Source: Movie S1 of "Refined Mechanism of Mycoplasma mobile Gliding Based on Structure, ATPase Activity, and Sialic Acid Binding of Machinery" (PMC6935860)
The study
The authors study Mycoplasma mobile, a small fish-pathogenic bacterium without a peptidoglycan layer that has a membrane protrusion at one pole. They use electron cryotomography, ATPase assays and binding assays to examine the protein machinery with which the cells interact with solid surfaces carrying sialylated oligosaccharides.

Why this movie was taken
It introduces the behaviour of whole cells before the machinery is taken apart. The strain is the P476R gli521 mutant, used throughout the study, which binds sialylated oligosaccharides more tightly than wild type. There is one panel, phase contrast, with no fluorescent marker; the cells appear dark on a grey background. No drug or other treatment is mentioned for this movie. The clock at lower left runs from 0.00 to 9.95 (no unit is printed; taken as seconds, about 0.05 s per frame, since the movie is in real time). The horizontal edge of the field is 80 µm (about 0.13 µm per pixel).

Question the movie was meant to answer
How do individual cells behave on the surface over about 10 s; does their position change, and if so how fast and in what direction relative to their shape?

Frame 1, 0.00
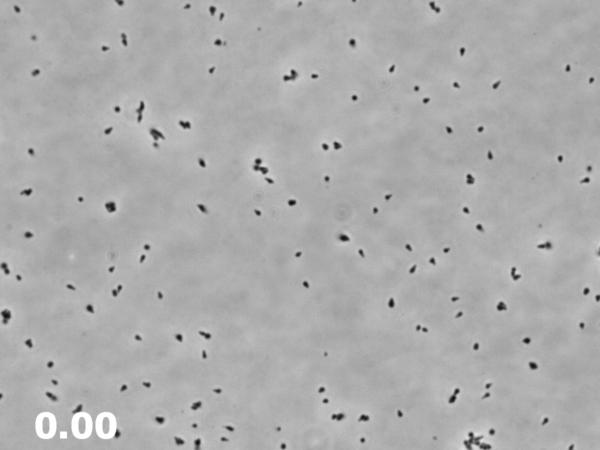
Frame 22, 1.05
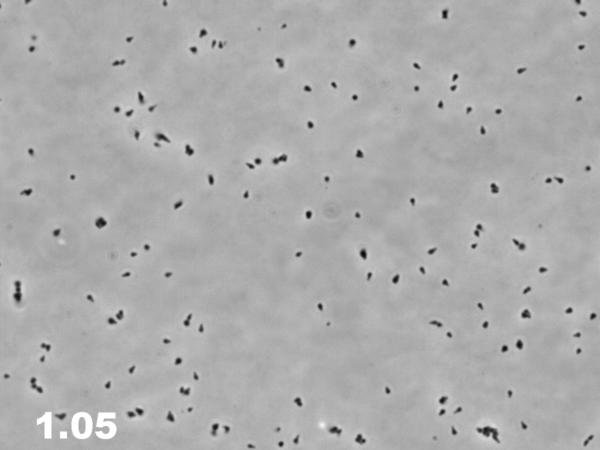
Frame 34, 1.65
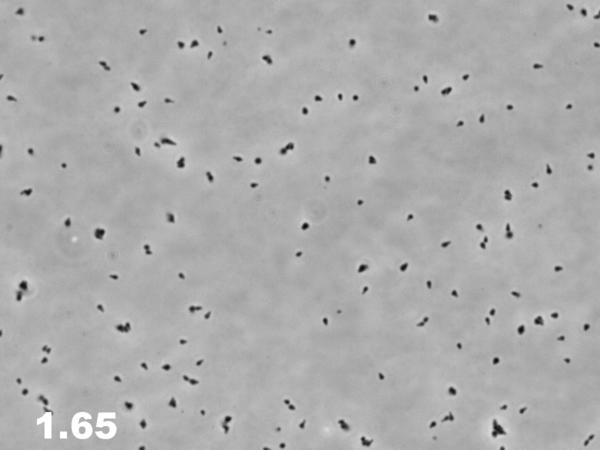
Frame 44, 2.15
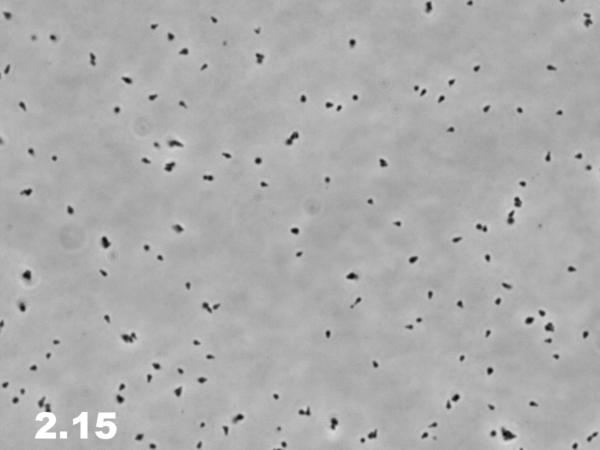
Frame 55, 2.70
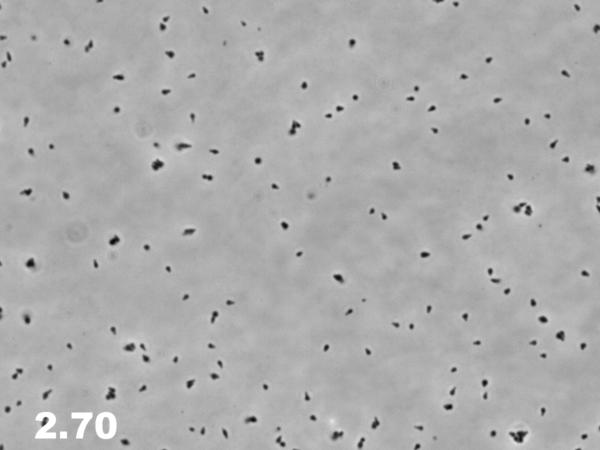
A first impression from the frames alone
A joined end-to-end pair is a persistent clockwise orbiter, not just a pivoting pair. Seen in frames: the same pin-shaped body is at the left of its loop near frame 22, top near 35-40, right near 55, bottom near 77, left again near 96, top near 114 and right again near 131. Its axis stays along the path and its narrow end leads in the clear frames. By-eye radius is about 1.9 µm, with a lap near 3.7 s at about 3.2 µm/s. After other cells touch it around frames 125-145, the loop is displaced by about 1 µm or more, yet clockwise turning continues. Inference: two cells pulling in tandem, or one dividing or elongated cell, can keep near-normal speed while turning about 30° per µm, close to three times the population mean. A slight misalignment of the two bodies could add turning. The notes describe only isolated episodes of a pair pivoting.

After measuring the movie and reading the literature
A two-lobed gliding cell circles; some singles too
One pin-shaped, two-lobed Mycoplasma body glides in tight clockwise circles through the 10-second movie at normal speed, but 9 of 110 single cells curve at least as tightly, and with so few two-lobed bodies in view it cannot be told whether being joined adds any turning.

What is untested comes first. No label shows how many gliding machineries this body has, so two cells pulling in tandem, or a misalignment between them, cannot be tested here. The comparison of shapes rests on three clear two-lobed bodies and stays inconclusive.

Mycoplasma mobile glides with its narrow pole in front. One pin-shaped body (n=1, track 74) circles clockwise on screen with a 1.83 µm radius and a 3.75 s lap, 621 deg before its first long collision, at 2.7-2.95 µm/s and about 30 deg/µm. Its narrow lobe leads. In frames 129-143 it tangles with a diamond-shaped cell; areas show the same two bodies parting. Contacts slow the turn and move the loop about 1.6 µm, but clockwise turning resumes both times, to a net 851 deg in 10 s. One detail was wrong: the axis points 25-33 deg inward of the path. Averaged images show two lobes, a neck and twice a single cell's darkness: a dividing or elongated cell or two attached cells.

So the reader's descriptive claim holds for this body: near-normal speed with about three times the mean curvature. Does being joined cause it? Of 110 single-cell tracks, 93 turn clockwise, and 9 of 110 curve at least as tightly. Eighteen singles complete a full turn in one unbroken run. Only two, however, match both its tightness and its 621 deg of unbroken turning, so such persistence is uncommon. Of seven long or two-lobed bodies, one exceeds the singles' upper quartile and the groups do not differ (p=1.0). Against my reading, all three of the clearest two-lobed bodies exceed the single median (17.8 against 9.9 deg/µm; p=0.14). An added effect of joining is therefore neither shown nor excluded.

The inward axis angle also appears in singles and grows with their curvature (rho 0.63, n=97), and a longer body should show more (inference). But dumbbell 5 and pin 52 depart from that rule in opposite directions, so its cause stays open.

The source paper uses Movie S1 for speed and direction; Fig. 4A plots curved and looped tracks and pin-shaped cells after detergent; Fig. S3A shows two machineries pulling oppositely. The nearest paper opened is the source itself. The dedicated study on gliding direction (PMC4751794) could not be opened and may already contain this.

Verdict: observation confirmed with one correction; description supported, mechanism untested; most likely an upper-tail example of clockwise curving.

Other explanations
1. The joined geometry adds turning, for example two misaligned pullers (about 25%). For: 3 of 3 clear two-lobed bodies curve more than the single median; the rear swings outward with a 25-33 deg inward axis angle, where a passively dragged rear should cut the corner (inference). Against: 1 of 7 long bodies above the singles' upper quartile; singles also show an inward angle that grows with curvature (rho 0.63, n=97, about 10 deg at the highest curvatures). If only the tip follows the circle, 0.92 µm on 1.83 µm needs about 30 deg (inference), so length alone may explain it. Mixed: dumbbell 5 kept 33 deg at 13 deg/µm, and pin 52 had only 6 deg at 18 deg/µm, so the angle does not track curvature across bodies and the length-only account fails there too.
2. What the body is: one elongated or dividing cell, or two attached cells. Unresolved. Fig. 4A 'Elongated' shows similar pins, but after Tween 60; doubled darkness and a neck fit dividing cell or pair.
3. Different bodies before and after contact: under 3%.
4. Drift, splice or tracking artefact: under 2%; stuck cells stay put, frame differences are steady.
5. Fixed tether: unlikely; the centre moved 1.6 µm and circling continued.

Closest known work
Nearest opened: PMC6935860, the source (passages and figures). Same strain, same movie, curved and looped tracks, pin-shaped elongated cells. Left as new: a measured orbit of one two-lobed body in untreated cells, its inward axis angle and its return after contacts.
PMC6068192 (opened, passages): ghosts rotate by pivoting on a tether, either sense; this body is intact and free-running.
PMC4937208 and PMC8262943 (opened, passages): cite the study below; no curvature or pair data in the passages found.
Not opened: PMC4751794, Morio et al. 2016, 'Gliding direction of Mycoplasma mobile' (citation; not in the open collection). From memory only, a lead: about 77% of cells curve to one side (left) at about 8.4 +/- 17.6 deg/µm, elongated cells also curve. It may already cover the population bias and even elongated orbiters; that could not be checked.

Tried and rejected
Other large cells left of centre were checked and do not match the stated phases. A tracker with a strict gap rule lost the body and was reseeded. Movie S6 tracks (93, 49% clockwise, 0.04 µm per frame) are mostly jitter and not used. My first draft said the refutation test was essentially met from segment counts; the per-body test is weaker and mixed, so that is withdrawn. The seven long bodies were hand-picked from a gallery; 36 may be a cluster and 161 and 169 are less clearly two-lobed. Single tracks are not all distinct cells, because a cell may be re-tracked after a contact.

